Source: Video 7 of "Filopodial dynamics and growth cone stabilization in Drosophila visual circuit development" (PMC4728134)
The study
The authors culture intact eye-brain complexes from Drosophila pupae in a sealed imaging chamber and use 2-photon microscopy to follow growth cones of R7 photoreceptors in the medulla, a visual neuropil, in wild type and without the homophilic adhesion molecule N-Cadherin (CadN).

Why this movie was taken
To compare filopodia of wild-type and CadN mutant R7 growth cones at the same stage, P + 28% of pupal development. After a title card, a representative growth cone of each genotype is shown side by side: left 'wt', right 'CadN' (CadN405 mutant R7 cells made by MARCM with GMR-FLP in an otherwise wild-type brain). R7 cells are sparsely labelled with the membrane marker CD4-tdGFP, which appears to be the orange-brown rendering. The pale grey tubes are probably the filopodia traced by hand in Imaris; the caption says only that individual filopodia are extracted. Imaging covers 1 h at one stack per minute; the movie may replay this period. No clock or scale bar is visible in the frames checked.

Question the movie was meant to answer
How do the number, length and movement of filopodia compare between the two growth cones over the same period?

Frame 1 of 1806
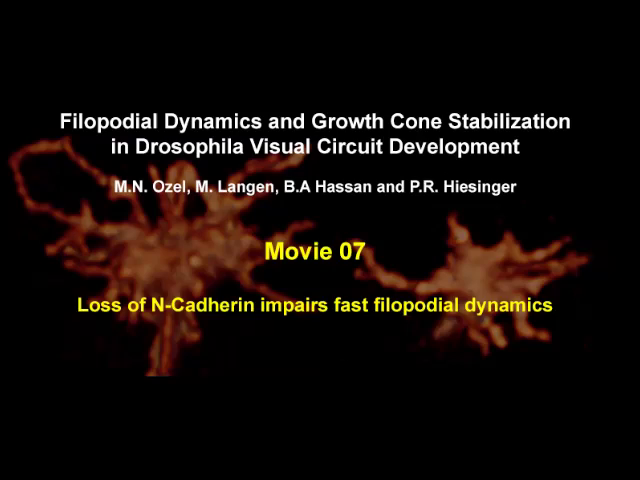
Each R7 photoreceptor sends an axon from the eye into the medulla, where at P + 28% its terminal is still a growth cone: a membrane expansion bearing thin filopodia. In growth cones generally, bundled actin drives filopodia outward by polymerizing at their tips, while retrograde flow and disassembly pull them back, so each cone continually samples nearby membranes. CadN on R7 binds CadN on neighbouring cells and links through catenins to actin, so it could anchor the terminal in its layer and also influence how filopodia grow, stabilize or withdraw. Because only the labelled R7 cells are mutant, surrounding partners still carry CadN, and a defect would point to a need within R7 itself.

Behind the title card, CD4-tdGFP outlines both cones already rich in filopodia. The wild-type cone has a broad body with processes radiating in many directions, one very long and curved; the thick stalk cut off at the edge of the volume is possibly its axon. The CadN mutant cone is more compact, with mostly shorter, stubbier projections and one long extension, so losing CadN does not abolish filopodium formation. One still image of one cell per genotype cannot show speed or lifetime; the title's claim of impaired fast dynamics remains to be tested over time.

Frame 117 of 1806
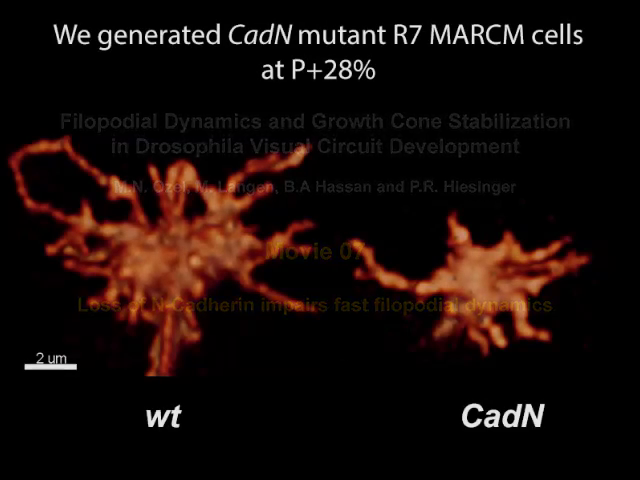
Neither growth cone has visibly changed its shape: every filopodium keeps its position as the title fades, so this is still one held time point and the brightening is not a rise in CD4-tdGFP. MARCM ties label to genotype, since the recombination that makes an R7 cell homozygous for CadN405 also removes the repressor of its membrane marker. The labelled cone is therefore the one lacking CadN.

A 2 µm scale bar now gives sizes, assuming it applies to both cells. The wild-type cone reaches roughly 12 µm across including filopodia, the mutant about 9 µm. The mutant's longest extension, roughly 3–4 µm and forked near its tip, shows that actin-driven protrusion can still proceed without CadN. The wild-type's long curved process, which I called a single filopodium, returns toward the cone and could be two filopodia meeting or overlapping in projection. Differences in speed or lifetime remain untested.

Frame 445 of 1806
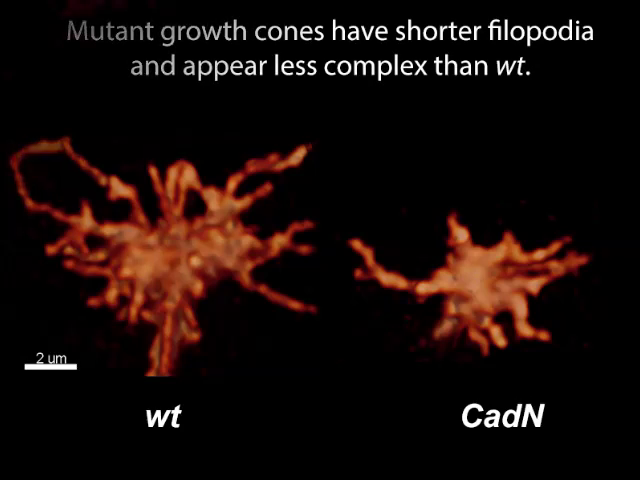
Both growth cones are still held at one time point: no filopodium extends, retracts or changes position. The slight paling at the top of the wild-type loop comes as the display begins to change and should not be read as a retraction.

The caption now states the static phenotype, and these two cells fit it. Several wild-type filopodia reach about 3–4 µm and some fork, whereas many mutant ones are nearer 1–2 µm, although a few approach wild-type length.

A filopodium's length reflects how fast actin assembles at its tip, how strongly retrograde flow and disassembly pull it back, and how long it survives. Without CadN, R7 filopodia might extend more slowly, withdraw sooner, or lack contacts that link their actin to neighbours and resist pulling. Fewer branches could likewise mean fewer starts or quicker loss. A single moment cannot separate these possibilities; tracking each filopodium over time could.

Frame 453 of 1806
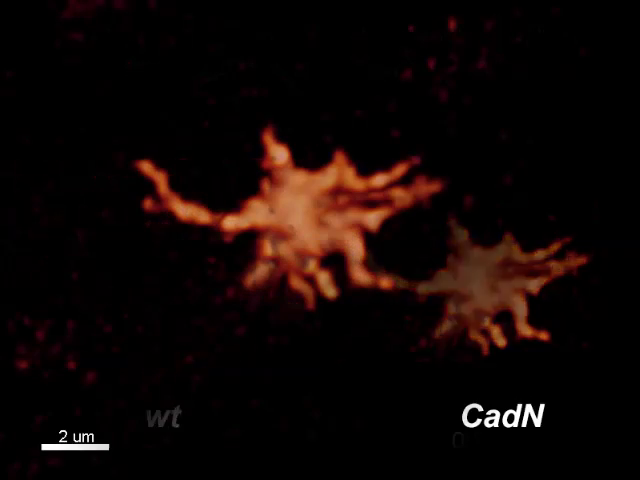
The CadN mutant R7 growth cone has not grown, and the wild-type cone has not retracted. The display is dissolving to a closer view of the same mutant terminal at the same moment, with the same forked extension and short projections. The apparent bridge between two mutant cones is only one image overlapping the other, not an adhesive contact.

Against the new scale bar the mutant still spans about 9 µm, matching the earlier measurement. This supports my assumption that one scale served both cells, so its smaller reach is real for this pair.

The mutant's membrane remains continuous from the cone body into its projections, including the fork, so lacking CadN has not stopped this R7 terminal from building branched protrusions. Their apparent stoutness is weak evidence about actin bundling, because filopodia are probably thinner than the microscope can resolve. A faint "0" near the label may mark the start of the time series; no dynamics are visible yet.

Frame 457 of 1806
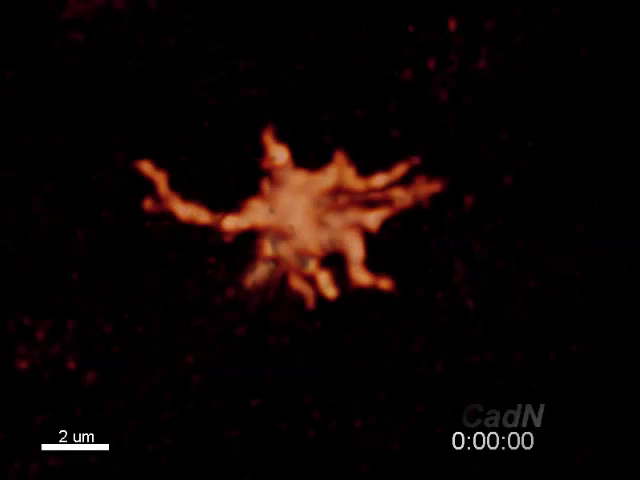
The CadN mutant R7 growth cone is unchanged: its outline matches the previous frame in every projection, and the overlapping copy has simply faded. The clock reading 0:00:00 confirms that the faint "0" marked the start of the series, so this is the baseline for judging filopodial movement.

At this moment the mutant has a forked extension of about 3 µm, a group of similarly long processes on the opposite side, and several shorter projections. One process of about 2 µm bends sharply near its end. It may be deflected by unlabelled neighbouring membranes or adhering to them; any such grip would have to use molecules other than CadN, since homophilic binding needs it on both cells.

In many growth cones filopodia change by micrometres within minutes. One stack per minute should therefore capture most extensions and withdrawals, but could miss the briefest ones.

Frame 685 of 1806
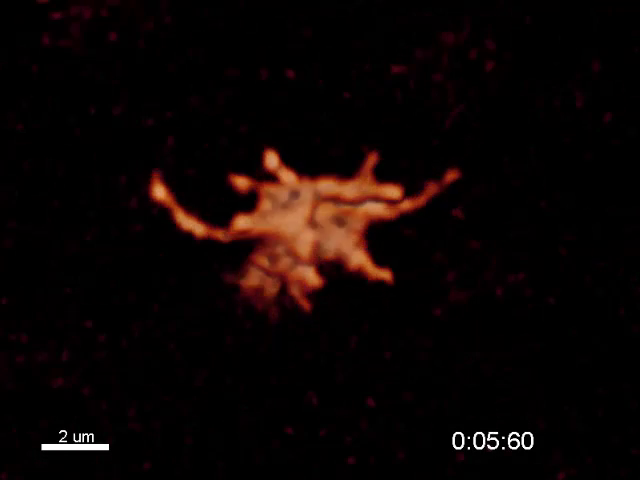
Without CadN, the R7 growth cone still remodels its filopodia: after a hold at time zero, about six minutes of imaging (0:05:60) reshapes most projections, while the terminal still spans about 9 µm. The long extension persists at roughly 3 µm but loses the side branch of its fork. The upper process is about half a micrometre shorter, a short bud stands beside it, and a thin new spike rises on the opposite shoulder. There, the cluster of similar processes has become one blunt process and one longer, thinner one.

Gains and losses together suggest that actin assembly at some tips is balanced by retrograde flow and disassembly at others. The bent process is now nearly straight, so any grip on a neighbour was probably brief. Membrane fills some gaps between filopodia bases, perhaps by lamellar spreading, though overlap in projection could look similar.

CadN is thus not required for filopodia to move; whether they move more slowly awaits the wild-type comparison.

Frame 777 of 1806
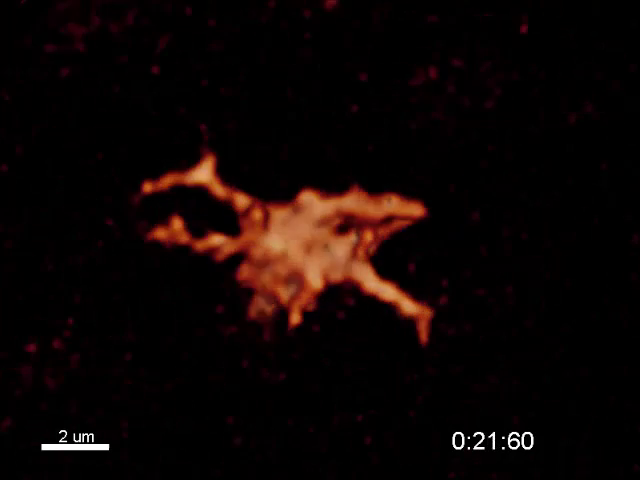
The CadN mutant R7 growth cone keeps redistributing its protrusions: over 16 minutes it replaces old reach with new, so its span stays between about 8 and 10 µm. A stub on the upper shoulder shoots out about 2 µm between roughly 16 and 19 minutes, then carries a swelling with a short side branch. The process on the opposite lower side advances, slips back by just under 1 µm, then regrows to about 3 µm with a bent tip. The shoulder spike is gone within about three minutes. The thin process near it carries the cone to its widest reach at 12 minutes, is still long at 21, then loses nearly 1 µm within a minute and ends blunter.

Such advance and slippage suggest tip actin assembly alternately outrunning and falling behind retrograde flow and disassembly. The original long extension survives, regaining a forked tip that later shrinks, so some filopodia persist while their ends turn over. Lacking CadN thus does not prevent extension of at least 0.6 µm per minute or new branching; any defect may lie in how often this happens or how long filopodia last.

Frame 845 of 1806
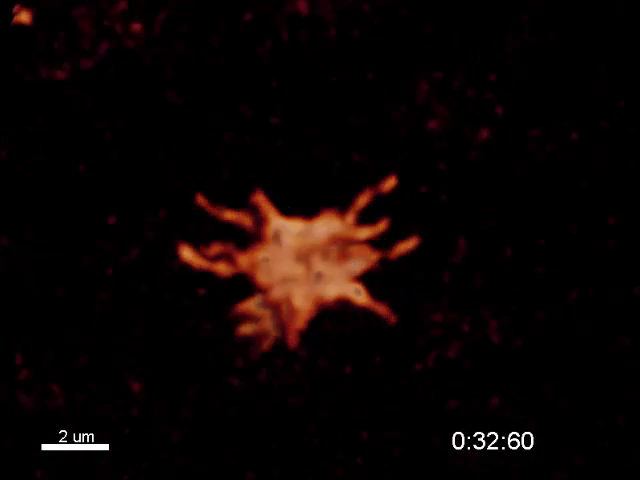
The CadN mutant R7 growth cone now trades a few long processes for more numerous, shorter ones, and over 11 minutes its span falls from almost 10 to about 7 µm, so the steady reach I described earlier has not lasted. The upper shoulder process loses its branched end, briefly lengthens near 29 minutes, then withdraws to a thin spike of about 2 µm. The bent-tipped process on the lower flank loses its end within two minutes and is roughly half its former length by 33 minutes.

Meanwhile the broad opposite lobe resolves into separate filopodia. One shoots out over 1 µm between 24 and 26 minutes, then gradually retracts; a neighbour appears at 26 minutes and grows to almost 2 µm. Another spike emerges beside the shrinking shoulder process.

New actin bundles can therefore still start without CadN. Faster growth than withdrawal in that one filopodium suggests a burst of tip assembly followed by retrograde flow winning, perhaps because adhesion is weak, but the wild type must show whether this is unusual.

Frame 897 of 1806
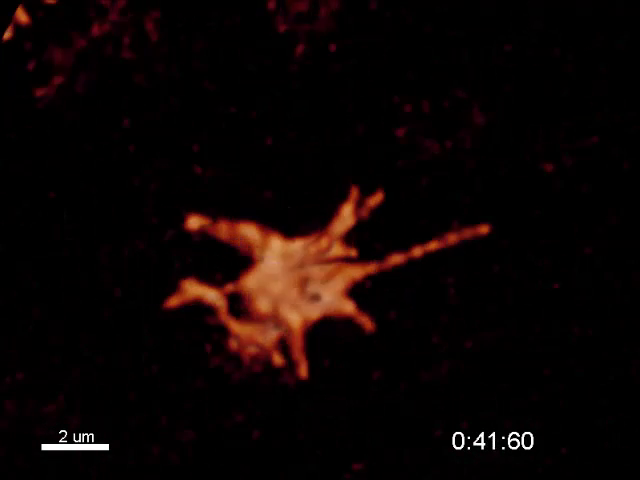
The CadN mutant R7 growth cone switches back from many short filopodia to fewer, longer ones. Its span stays near 7 µm until about 37 minutes, edges up to about 8 µm, then jumps to 10 µm by 42, so the shrinkage I described earlier was temporary. At 36 minutes several tips on one side end on a single straight line, which is probably cropping, so their shortness there is not a retraction.

Two filopodia follow different courses. A forked process lengthens by nearly 2 µm between 36 and 38 minutes, then gives most of it back by 42. A thin filopodium already present at 33 minutes is a spike about as long at 37, creeps outward until 40, pauses, then leaps about 1.5 µm in the last minute to become straight and nearly 4 µm long. Meanwhile a neighbouring spike disappears into a thicker process, and the lower flank grows a new one.

Neighbouring filopodia can therefore gain and lose length at once, suggesting that actin assembly is controlled tip by tip, perhaps with competition for shared actin or membrane. Without CadN, one burst exceeds 1 µm per minute, which makes a simple inability to extend quickly less likely here; short persistence remains possible.

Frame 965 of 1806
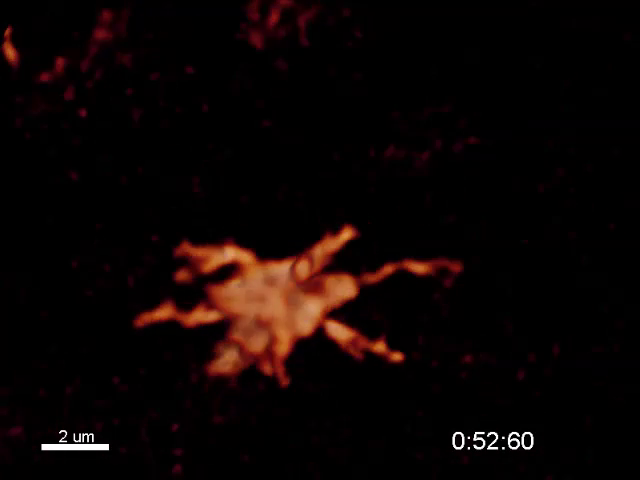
The CadN mutant R7 growth cone enters a steadier phase: its main filopodia persist for 11 minutes while their tips keep changing, and its span stays near 10 µm. The long filopodium that grew from a spike at 36 minutes gives back about 1 µm by 44 minutes, then largely holds its reach, ending wavy with a small hook. It has now lasted about 17 minutes, so short persistence does not apply to every filopodium here.

Elsewhere, the bent process straightens and advances about 1 µm by 47 minutes, and the lower-flank spike slowly more than doubles to over 2 µm. One shoulder process shortens and splits into two branches that swing to a new direction; the fork on the other is lost, returns briefly and is lost again.

Stable shafts with restless tips suggest that actin assembly and retrograde flow nearly balance overall. The waviness might mean slack or contact with unlabelled neighbours, which would have to hold by adhesion other than CadN.

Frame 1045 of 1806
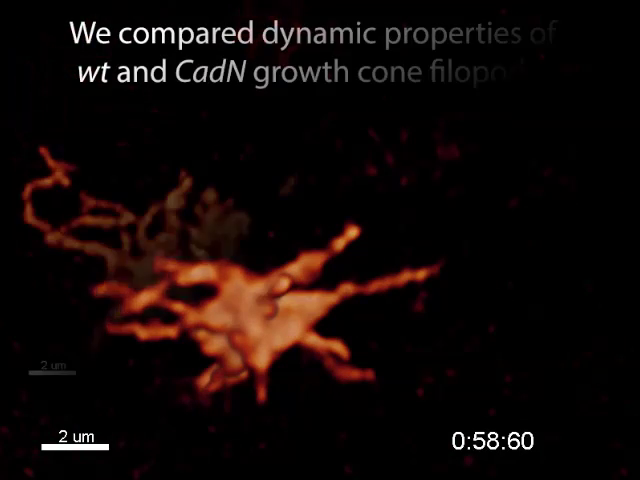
The CadN mutant R7 growth cone is still starting and remodelling filopodia as its hour of imaging ends, with its span about 10 µm. Between the forked shoulder process and the long process below it, a faint stub of about 1.5 µm at 55 minutes becomes a filopodium roughly 3 µm long by 57, now among the cone's farthest-reaching. From then on it seems to meet a branch of the shoulder process, enclosing a gap, though crossing in projection would look the same.

On the opposite flank, a process first forks at its tip, then separates into two branches over most of its length. The long filopodium that was a spike at 36 minutes loses its hook and waviness, appears to shorten by about 1 µm, then regains most of it in roughly a minute. Its straightening may mean retrograde flow put it under tension.

Having lasted at least 23 minutes, it shows that some mutant filopodia both persist and move fast. The clock then holds, and the fading-in wild-type cone is only overlaid; its dynamics remain unseen.

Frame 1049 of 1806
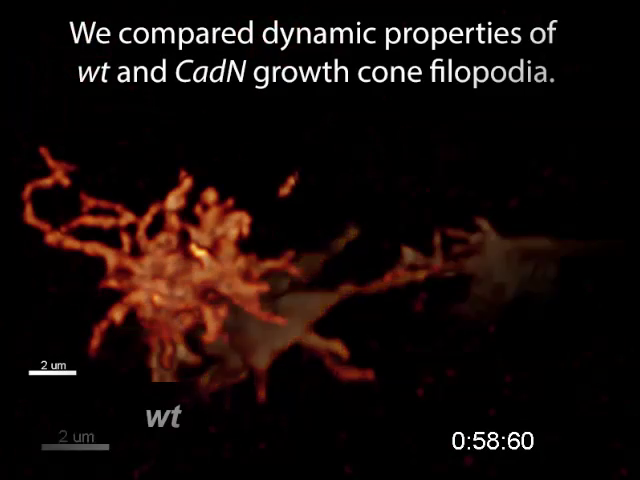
Neither R7 growth cone has moved: the clock still holds at 0:58:60 while the mutant close-up dissolves into the side-by-side pair. The mutant process that seems to link the two cones is overlay, not adhesion between cells. The clock belongs to the mutant series, so it does not date the wild-type cone.

The wild-type cone is not shown at its opening moment: it has remodelled its filopodia while still spanning about 12 µm. Its long curved process, which looped back to the cone in the opening view, now ends in a free, forked tip, and the long filopodium on its opposite shoulder is gone. In another movie of this study the same cone looks like this about 20 minutes into its hour. The loop was therefore probably two filopodia meeting or overlapping.

The cone still carries a dense crown of slender, often curved or forked filopodia, whereas the mutant kept fewer processes around a broad body. CadN contacts might help R7 start or retain more filopodia, but this remains a guess from one cell each. A labelled fragment about 1 µm long lies apart from the wild-type crown; it could be a filopodium tip whose shaft is too dim to render, or membrane from another cell. How the wild type got here is unseen.

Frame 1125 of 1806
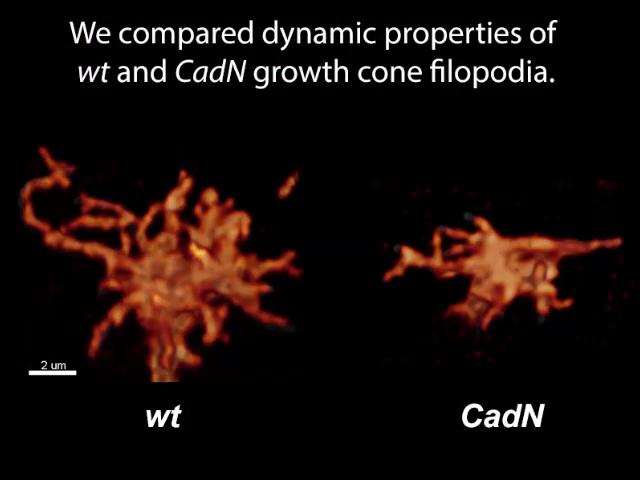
Neither R7 growth cone extends or withdraws a filopodium here. The mutant has left its end-of-hour shape because the display has returned to an earlier moment: its forked, broad-tipped extension and long opposing process are those it had at about 12 minutes (0:11:60). It has not rapidly remodelled.

At this moment the mutant's long axis measures about 10 µm, against 9 µm at time zero, because the thin opposing process had advanced. Its deficit in reach beside the wild-type's 12 µm therefore changes from minute to minute. The mutant differs more across that axis, reaching about 5 µm against roughly 9–10 µm, because the wild-type cone sends filopodia nearly all around its body. CadN contacts might help filopodia survive in many directions, but cell orientation and projection could also produce this asymmetry.

Faint grey spots now appearing near several tips in both cones are probably the filopodial traces fading in, not new membrane. Tracing could separate steady growth from repeated advance and retraction, which overall reach hides.

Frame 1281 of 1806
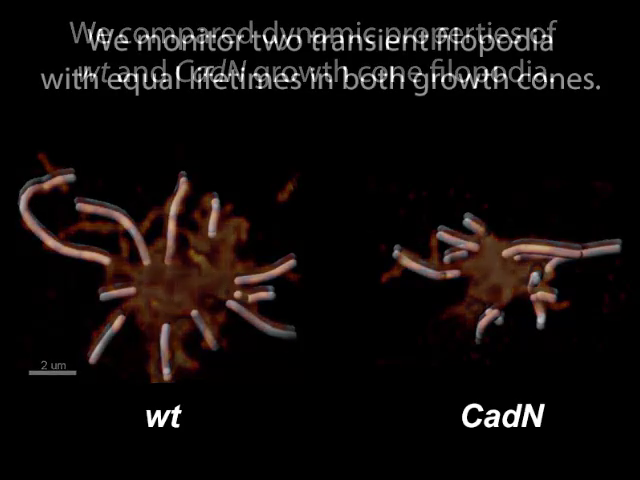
Neither growth cone remodels here; its membrane signal only dims, so the traced filopodia stand out against the cone body. About a dozen are marked in each, though overlap in the mutant makes counting uncertain. The larger difference is in length: most wild-type traces run about 1.5–4 µm, whereas most mutant ones are nearer 1 µm, with a few of 3–4 µm. At this moment, lacking CadN seems to limit reach more than number, though several branches and lobes are untraced.

The long curved wild-type process is followed as one filopodium of about 7 µm with a free tip, and the neighbour beside it is traced separately as one of about 4 µm. This fits two filopodia whose ends met or overlapped in the opening view.

The caption announces a pair of transient filopodia matched for lifetime in each cone. Holding duration equal means a length difference would point to how fast actin assembly and retrograde flow move the tip. It cannot show whether CadN changes typical lifetime, since lifetime is the selection criterion.

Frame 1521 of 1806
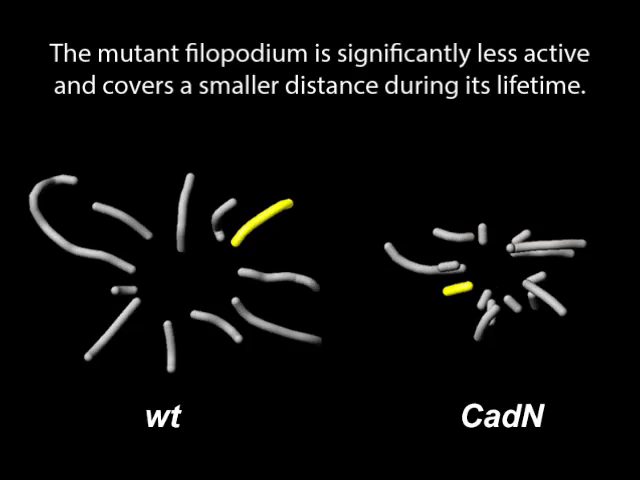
The two transient R7 filopodia behave differently once the traces leave their opening hold: the highlighted wild-type filopodium extends from just over 2 to nearly 3 µm and straightens, while the highlighted CadN mutant one stays near 1 µm. The mutant traces fit its membrane at about 14 and 15 minutes, so this is one minute of imaging, slowed down. Both filopodia fade in already formed, so their initiation is not seen. In the wild type, actin assembly at the tip is probably outrunning retrograde flow. In the mutant, the two could balance or both be slow, perhaps because fewer adhesive contacts hold actin against the flow.

The wild-type cone is at last seen remodelling: one curved filopodium shortens from about 4 to 2.6 µm, a brief short one comes and goes, and the 7 µm process persists. The mutant carries about fourteen traces to the wild type's eleven. Most are short but several are near 3 µm, so any limit is on reach rather than number. The caption's lower activity fits this pair so far, but an earlier mutant burst above 1 µm per minute shows it does not describe every filopodium.

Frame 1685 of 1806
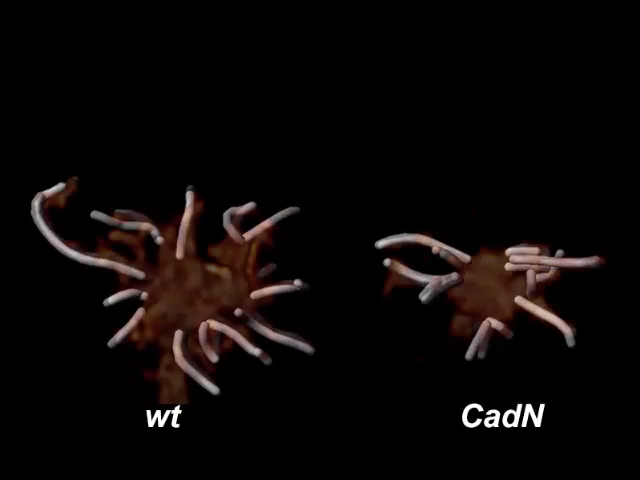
The highlighted wild-type filopodium reverses repeatedly, while its CadN mutant counterpart barely moves. The wild-type one slips from nearly 3 to about 1.4 µm, then regrows to about 2.5 µm, so its tip travels at least 2.5 µm. The mutant one drifts from about 1 to 0.7 µm, then vanishes. At one step the whole mutant set is repeated unchanged while the wild-type set moves, so part of the mutant's stillness is missing data. A wild-type filopodium of similar length still occupies the highlighted site, either the same one without its highlight or a successor.

In the wild type, tip actin assembly probably falls behind retrograde flow and then overtakes it. CadN contacts might act as a clutch, intermittently coupling actin to neighbouring membranes so that assembly drives the tip forward; in mammalian growth cones, stronger N-cadherin coupling slows retrograde flow [PMC6946565].

Elsewhere in the wild-type cone, one filopodium shortens from over 3 to 2 µm, another lengthens from 2 to 3 µm, and short ones come and go. Yet one mutant filopodium grows from 1.6 to about 4 µm: it is the shoulder stub whose membrane shot out between 16 and 19 minutes, which weakens my inference of limited reach. The traces thus cover only a few minutes of the hour. The defect is a tendency at most, and one chosen pair cannot establish it.

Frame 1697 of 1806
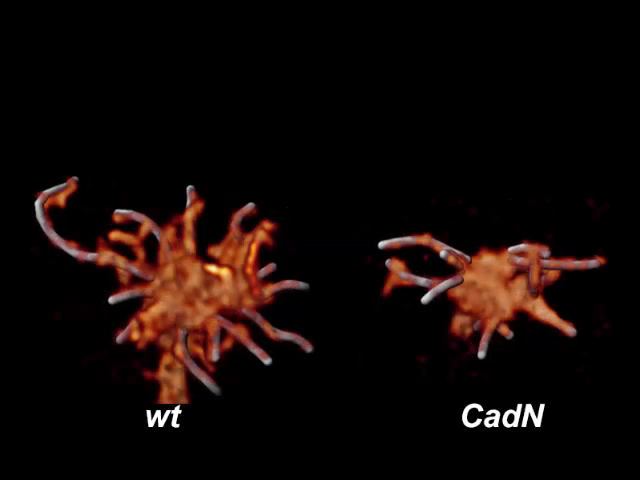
Neither R7 growth cone shows an event that can be dated from the fade itself. CD4-tdGFP returns while one set of traces dissolves into another, so filopodia that shorten, vanish or shift were not necessarily withdrawn. The previous frame already mixed both sets: the mutant's lower pair becomes mainly one process, so part of that apparent branching was overlay.

The returning moment probably lies just before the last played traces, at about 19 minutes for the mutant; the same wild-type cone has this shape at 27 minutes of its own hour in another movie of this study. No trace occupies the highlighted wild-type site here, so the filopodium seen there in the last traces was probably a successor, and the two chosen filopodia could indeed have ended together.

Membrane and traces together show what tracing captures. The mutant keeps a filopodium of about 4 µm, with membrane along much of its length, so R7 can build long protrusions without CadN. The wild-type cone still sends filopodia nearly all around, while the mutant's cluster more on opposite sides, leaving a smoother body edge between.

Both cones also carry membrane branches without traces, so counts and movements are incomplete.

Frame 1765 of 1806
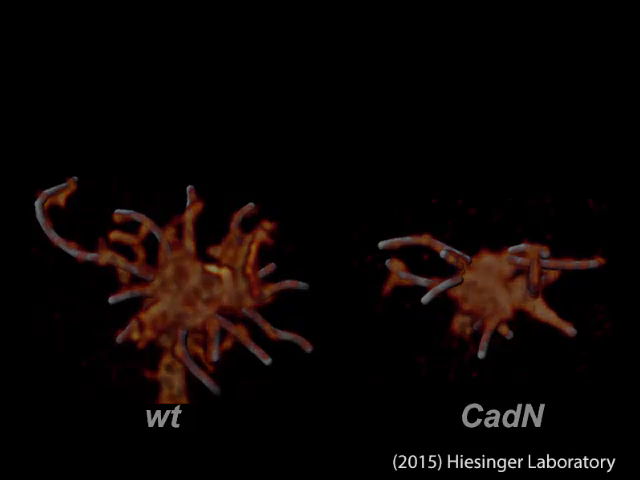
Neither R7 growth cone extends, withdraws or branches here: every membrane process and traced filopodium holds its place until the display fades, so the late dimming is not loss of CD4-tdGFP. The held moment leaves about twelve traces on the wild type and ten or eleven on the CadN mutant, similar numbers given the overlap. The wild-type filopodia surround more of the cone and are often long and curved.

Together, the sequences show that R7 can start, branch and rapidly extend filopodia without CadN, and keep one for over 20 minutes. The matched pair still favours livelier tips in the wild type, where the filopodium reversed repeatedly while the mutant one barely moved. CadN probably tunes how actin assembly, retrograde flow and adhesion balance, rather than powering protrusion itself. Because the mutant cone also produced fast, long filopodia, one cell per genotype cannot show how strong or general the defect is; that needs measurements across many cells.

